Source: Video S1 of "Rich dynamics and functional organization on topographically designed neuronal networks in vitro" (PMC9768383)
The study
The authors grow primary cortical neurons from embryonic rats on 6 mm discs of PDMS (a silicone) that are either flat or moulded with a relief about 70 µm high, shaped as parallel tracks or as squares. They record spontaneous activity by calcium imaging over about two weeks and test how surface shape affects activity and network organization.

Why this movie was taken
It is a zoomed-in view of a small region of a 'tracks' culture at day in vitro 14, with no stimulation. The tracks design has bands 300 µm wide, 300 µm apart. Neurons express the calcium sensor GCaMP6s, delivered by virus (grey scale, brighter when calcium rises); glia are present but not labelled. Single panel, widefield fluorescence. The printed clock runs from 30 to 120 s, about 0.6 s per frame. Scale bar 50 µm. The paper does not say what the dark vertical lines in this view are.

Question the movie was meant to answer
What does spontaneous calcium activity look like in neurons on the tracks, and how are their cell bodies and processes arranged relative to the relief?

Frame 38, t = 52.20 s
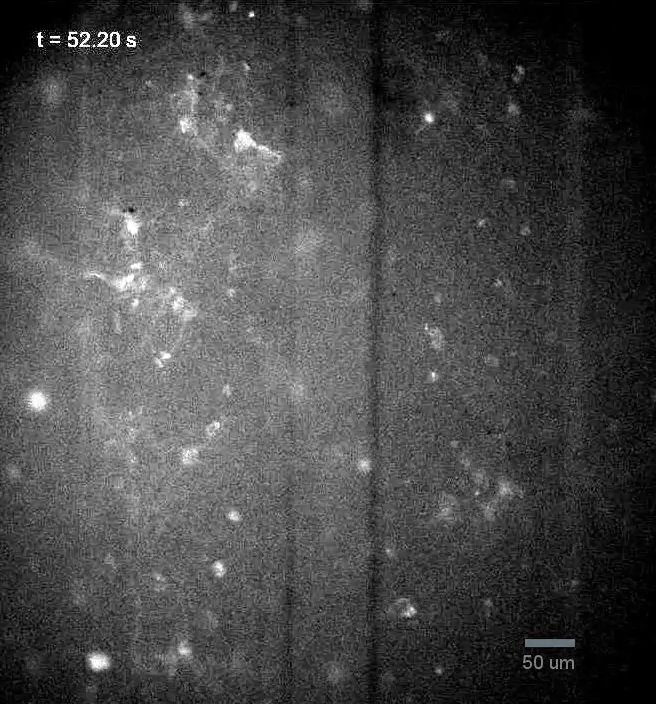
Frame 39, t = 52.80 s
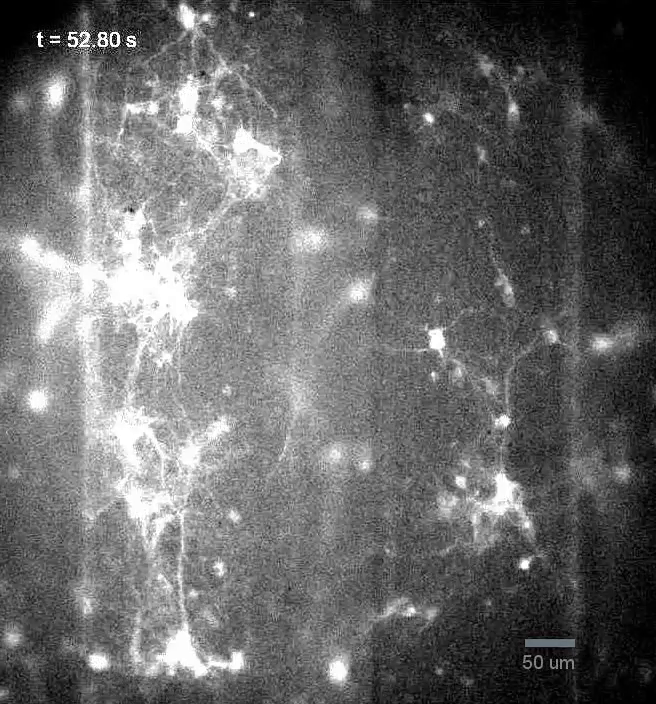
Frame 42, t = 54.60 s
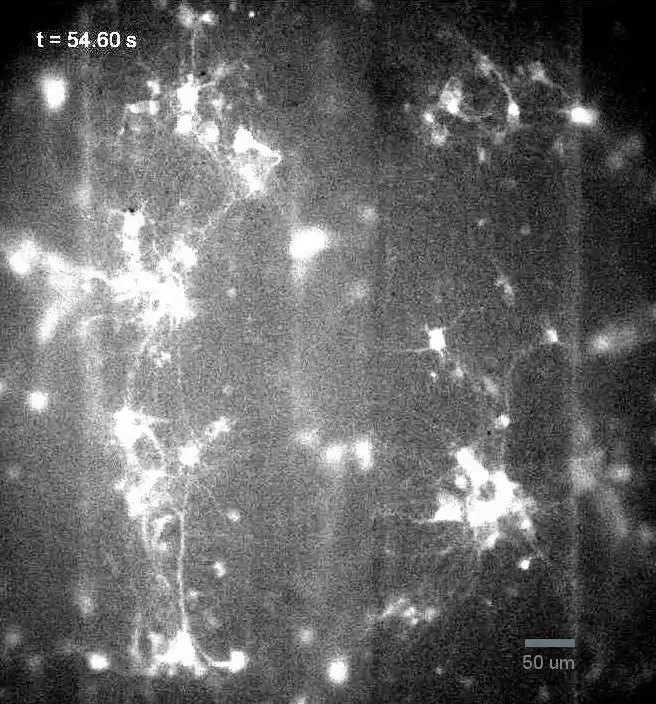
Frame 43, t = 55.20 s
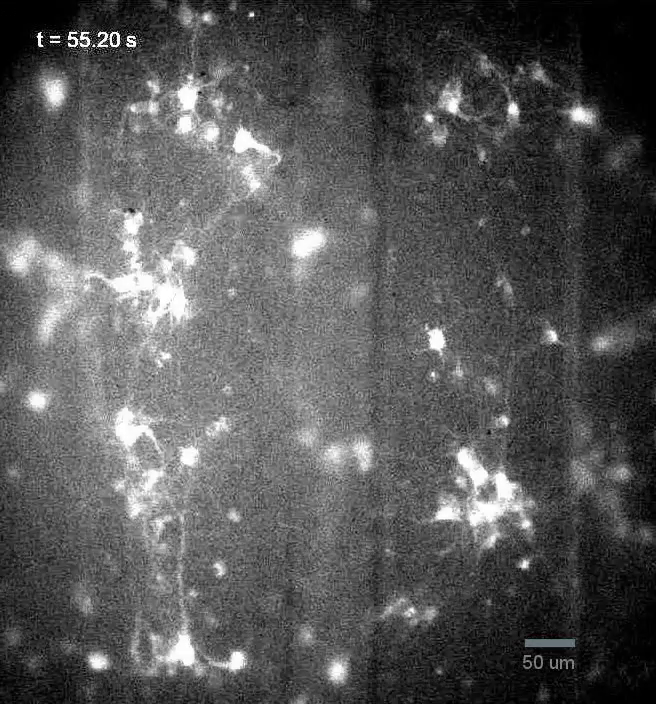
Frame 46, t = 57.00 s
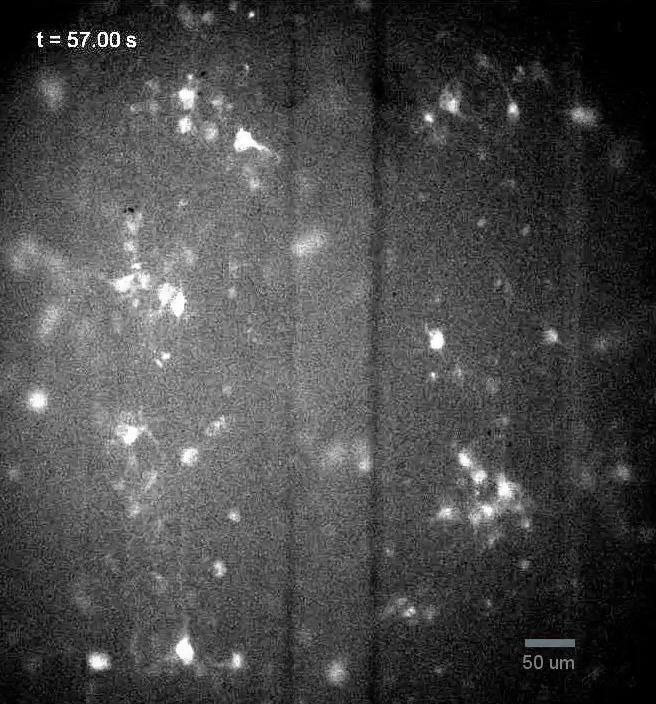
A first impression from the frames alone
The fifth event looks like the ignition stage of the third burst, stopped before it spread. Seen: at 52.2 s the third burst first appears as a small pattern: tapering neuron with its process, speck neuron, outer cluster cell with its outward process, and a few neighbours. One frame later the whole left strip saturates. The fifth event (from 73.8 s, clear at 75.0 s) lights nearly the same cells and processes but spreads only modestly. Inference: one starter group may ignite both, with network state in the next few hundred milliseconds deciding between full burst and abort. The sixth burst went from rest to widespread within one frame, so any such stage there was missed or absent. Alternative: these are simply the most responsive or best labelled cells, seen first in any event.

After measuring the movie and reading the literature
Small bursts can reuse a big burst's opening cells
In two short movies of cultured rat neurons, cells that lit up at the opening of a large burst also lit up in a few smaller events that never spread fully, but whether those cells start anything was not tested.

What cannot be answered comes first. No cells were stimulated or silenced, the recordings are short and the field is a small part of the culture. Whether any early cells start a burst, and what decides between spreading and not, is untested.

The picture reported is right. At 52.2 s, 35 of 123 small regions in the left strip are lit and the right strip is dark; a frame later almost the whole left strip is active. This is not a blended, repeated or shifted frame. The fifth event contains 34 of those 35 regions, chance 17, and stays small. The sixth burst shows no such opening.

The special pairing is wrong. The fourth event contains all 35 and resembles the opening better; with it taken into account, little specific link to the fifth remains. The event at 104 s shares 16 of 35, and the one at 117 s does not match. Fading large bursts do not reproduce the pattern. With one opening caught, unusually responsive cells remain a live explanation in this movie.

The second zoomed movie, from a squares culture, is faster. Its two largest bursts open with 23 and 14 regions, 11 shared. One smaller event, of twelve, contains 19 of the 23 and 8 of the 14, and few of the regions that join during spread (14 of 201). The other eleven contain at most 2 and 3. Responsiveness or labelling fits this poorly.

Several results go against an ignition story. Eleven of twelve smaller events there are something else. The matching event has 23 regions in neither opening and is brighter than the openings, so it is not simply an opening cut short. Another event shows the spread pattern with no opening before it. The early set is thus neither enough for a full burst nor visibly needed in these fields.

The best reading is that local sets of cells are re-used in events of different size, seen in three openings from two cultures. They may be early followers of activity from elsewhere; the paper's track-guided fronts and an earlier warning about small recorded areas allow that.

The paper already shows large and small events in the same regions and modules with collective events of their own, at 5-10 neurons per region. It does not, in what I read and viewed, compare a burst's opening with a small event. Leader sites are known from electrode work, and bursts that may or may not follow local drive from modelling. What is left is a small optical example of a known kind.

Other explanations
1. Most responsive or best-labelled cells. Main movie: not excluded, about 30%. For: the same set in f57, f74 and partly f123; all 35 are active in f39. Against: f38 correlates with peak response at 0.16 and baseline at 0.25; f146 does not match; fading bursts do not reproduce f38 (-0.06 to 0.19). But f57 and f74 correlate with peak response at 0.39 and 0.41, which favours this rival for them. Video S2: about 10%; opening vs peak response 0.04 and 0.20, vs static brightness 0.05 and 0.07; of the 11 shared opening regions 8 are active in event 345 and 0-2 in each of the other 11 events.
2. Early followers of activity arriving from outside. For: small field in a 6 mm disc; paper's fronts run about 17 mm/s along and 3 mm/s across tracks; f38 regions span the strip; right strip lags a frame. Not testable here. About 45% that the origin lies outside; compatible with the main explanation but removes 'ignition' from this field.
3. A separate small-event ensemble that merely coincided in time with a burst front. For: event 345 has 23 regions of its own, and event 223 spreads without the opening. Against: two of two largest Video S2 bursts open with overlapping sets. About 20%; cannot be settled with three openings.
4. Partial sampling of one simultaneous rise. Against: f38 is not a scaled f39 (0.19), and unsaturated ROIs agree (f38~f57 partial 0.61-0.66; f38~f74 0.45-0.48). For: GCaMP6s and display saturation. About 10%.
5. Blend, splice or drift: excluded.

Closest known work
Nearest: PMC5567348 (opened, passages): rat cortical cultures on electrodes; major leader sites (76 of 653 channels) are promptly and reliably recruited in network bursts, and burst patterns group by leader. Same: repeated early set. Left over here: the early set seen optically with cell bodies and processes, and 1 of 12 smaller events in Video S2 (2-3 of 4 in the main movie) repeating it without a full burst.
PMC5549760 (opened, passages): ignition sites overlap functional communities; in its model, mild stimulation of a region may or may not give a burst. Differs: that outcome test is simulated.
PMC3704672 (opened, whole abstract): burst leaders shape spontaneous and evoked patterns; no partial events.
PMC6554329 (opened, passages): apparent leaders in small recorded areas may lie downstream of an outside initiation zone; supports rival 2.
PMC4177675 (opened; word search for 'aborted', 'failed', 'partial' found no match, otherwise title and abstract opening only): modelled hub clique.
PMC4815764, PMC3704913 (not opened): state-dependent sub-population propagation; coherence from noise.

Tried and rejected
Blend, duplicate or drift as the source of f38. f38 as a dim copy of the full burst (16, 28). Baseline brightness as the driver (9, 36). Fading bursts as a matched-size control (36, 41). A special third-fifth link: mostly vanishes once the fourth is included (16, 36). Uncorrected Video S2 traces gave about 0.4 between the 385 opening and most small events; removing diffuse haze separated them (17, 27). An opening hidden just before event 223: none found (41). Scale-bar measurement failed (28).

